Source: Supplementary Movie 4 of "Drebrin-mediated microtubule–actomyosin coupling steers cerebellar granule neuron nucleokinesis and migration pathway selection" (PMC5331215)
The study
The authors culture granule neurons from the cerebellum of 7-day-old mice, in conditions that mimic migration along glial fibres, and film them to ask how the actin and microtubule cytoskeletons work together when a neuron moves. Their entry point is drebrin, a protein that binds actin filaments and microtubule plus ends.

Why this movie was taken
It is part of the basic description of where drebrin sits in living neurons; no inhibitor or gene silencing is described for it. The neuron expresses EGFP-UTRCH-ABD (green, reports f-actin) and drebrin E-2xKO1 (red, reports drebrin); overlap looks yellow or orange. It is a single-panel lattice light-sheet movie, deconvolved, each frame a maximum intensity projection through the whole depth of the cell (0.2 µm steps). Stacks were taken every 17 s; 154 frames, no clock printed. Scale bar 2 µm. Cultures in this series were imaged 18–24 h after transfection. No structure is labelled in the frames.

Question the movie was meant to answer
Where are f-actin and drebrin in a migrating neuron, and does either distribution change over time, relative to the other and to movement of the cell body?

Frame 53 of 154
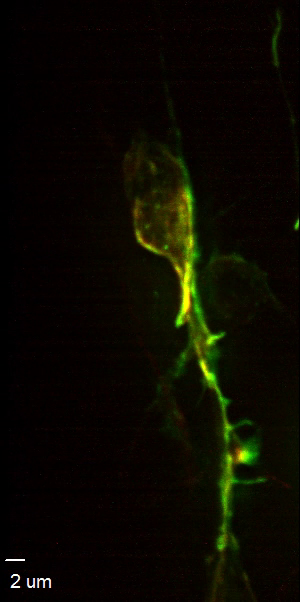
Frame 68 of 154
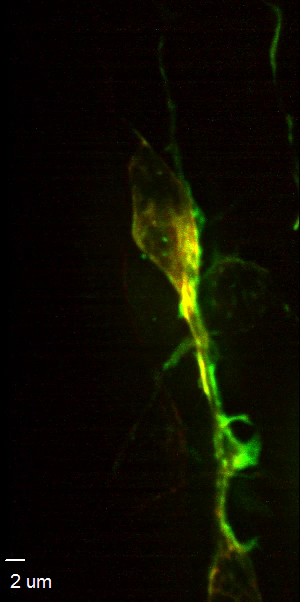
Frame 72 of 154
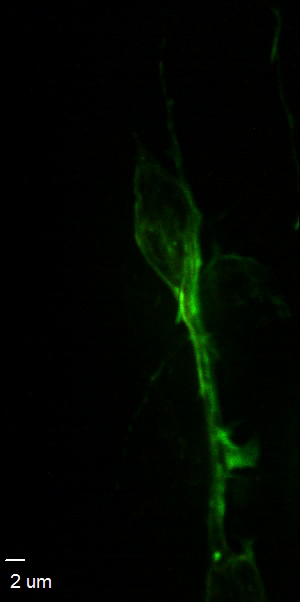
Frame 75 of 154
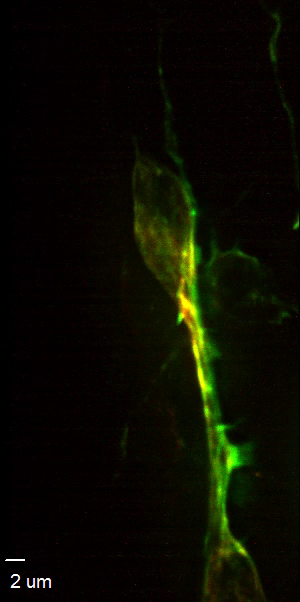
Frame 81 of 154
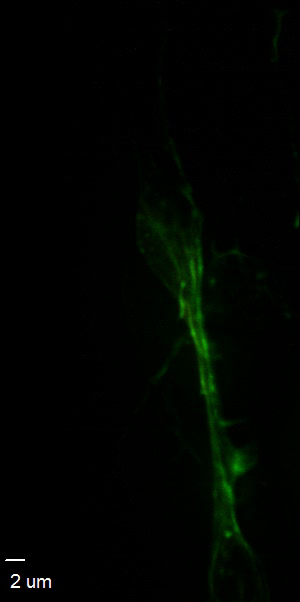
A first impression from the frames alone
A short f-actin-tipped stump and its drebrin-rich focus keep their place while the soma advances up to and over them. Seen: the rod formed by veil collapse near frame 53 leaves a pointed stump. Through frames 66, 72, 79, 84, 97, 102 and 110 it stays within roughly 1 µm of one place in the field. The rear of the soma advances several µm over that time, including about 3 µm in frames 84-93. The shared focus beside the stump lies at the convergence of the neck walls in frames 57-84. From about frame 102 a loop or patch rich in both proteins sits at nearly the same place, but now inside the soma front. Inference: what the notes treat as separate structures (rod, neck bundle, loop in the soma) may be one site fixed to the substrate or a neighbour, which the soma is drawn onto and then over. That is how a traction point would behave, and it differs from a bundle carried forward ahead of the soma. Replacement by new structures at the same place is possible.

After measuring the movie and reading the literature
Cell body reaches a stationary actin–drebrin spike
In one filmed brain neuron, a small actin-tipped spike on the neck stays within about 0.7 µm of one place for about 15 minutes while the front of the cell body widens down to reach it; what holds the spike there, and whether it pulls the cell, was not tested.

First, what could not be tested. This file has no adhesion, myosin, force or depth data, so nothing here shows that the spike is attached, that it pulls, or that it lies inside the soma. The case is one spike in one cell, with no clear repeat in five other movies opened.

A granule neuron sends out a leading process and draws its cell body along it. The first reader noticed a neck spike, green at the tip and drebrin-rich at the base, that seems to stay put while the cell body arrives.

That core is seen. The spike forms as a side veil collapses around frames 50-55 and shortens by 0.8-1.8 µm. From frames 58 to 111, about 15 minutes, template tracking holds it within about 0.7 µm along the axis, with a slight forward creep in one of two templates. Field drift is about 0.3-0.5 µm. Over frames 63-118 the left flank of the soma front advances about 4.3 µm and meets the spike. The same kymographs show a slanted band when the soma moves early on, so the flat band is not blindness to motion. Frames 98-113, viewed one by one, show the spike's base becoming the loop within the soma outline, the green tip still attached in 107-111.

Several results go against the full claim. The brightness centroid of the drebrin-rich focus shifts by up to 1.9 µm between frames 68 and 78; its box is biased, so a fixed focus is neither shown nor excluded. The soma body moves only about 2 µm, and the '3 µm rear advance' in frames 84-93 is mostly the cone-shaped rear thinning to a tail. From about frame 118 the soma is still, so the stationary loop afterwards says nothing. The soma reaches the spike but scarcely passes it. A surface fold or the right-hand green process could overlie the soma. In Movie 6 the nearest analogue, a filopodium base with JAM-C, moves back toward the soma.

An ordinary reading suffices: the process is itself anchored, as the stationary fan suggests, and an advancing soma meets its spurs. The source paper shows this cell in Fig. 2b with the neck site unremarked and proposes JAM-C puncta in the drebrin zone as contact points. The same laboratory had already reported somata sliding past adhesions in F-actin-rich leading process. What is left as new is a finer view, in one cell, of a drebrin-rich spur and its apparent change into a loop.

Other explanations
1. Passive feature of a stationary shaft, no special traction. For: the fan is also stationary. Against: nothing measured; it differs from the best explanation only in mechanics. About 45%, overlapping with it.
2. Replacement: the later loop is a new structure at a constriction or fold. For: loop shape changes greatly within 17 s steps, focus faint in 105-106, focus centroid shifts earlier. Against: green tip attached to the loop in 107-111. About 30%.
3. Projection: the loop lies on the upper or lower surface, or belongs to the green process along the soma's right side. For: maximum projection; a green curved line from the right flank runs toward the loop in 107-138. Cannot be tested in this file. About 25%.
4. Geometric landmark: the neck is pinned where the process bends round an unlabelled fibre or neighbour. For: bend there in frames 46-57. Against: a discrete green-tipped spike persists. About 15%.
5. Drift or display artefact. Against: references stable to about 0.5 µm and flat band beside a moving soma. Under 3%.
These overlap and do not sum to 100%.

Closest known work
NEAREST, opened: PMC4289176 (Trivedi 2014). Same cell type and laboratory; JAM-C/Cadm3 adhesions begin in the F-actin-rich proximal leading process and the soma 'translocated past adhesion plaques originally located in the leading process'. Left as new: only the finer view in one cell of an actin-tipped, drebrin-rich spur and its apparent change into a loop.
Opened: PMC7490296 (review), citing Jiang 2015 and Umeshima 2019 for a myosin-II-dependent contraction centre in the proximal leading process of granule cells; same place, force not drebrin. Those two papers were not opened.
Not opened: PMC3062553 (endocytosis and adhesion proteins near the soma), PMC4422745 and PMC3356577 (drebrin in neuronal migration; the abstract openings shown do not describe this).
Source PMC5331215: read by passages.

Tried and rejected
Drift as the cause: rejected. Fixed-box tip finder and focus centroid: biased; the focus result nevertheless goes against a fixed focus and is reported. Automatic rear detection: jumped between tail and soma; its rear values are not used. Fixed-threshold flank values in a check jump in some blocks; the smoothed left-edge measure of checks is used, which also fails near frames 53-58 at x=160. Soma-shoulder template (NCC down to 0.37) and branch-base template (jumps of about 20 px) in a check: not used. Filopodium at y about 445: sideways to -10 px, NCC down to 0.47, not used. Movie 6 drift check and neck width: lost when a check stopped with an error and not rerun. Frames from about 118 as evidence of fixation: rejected, since the soma is still.

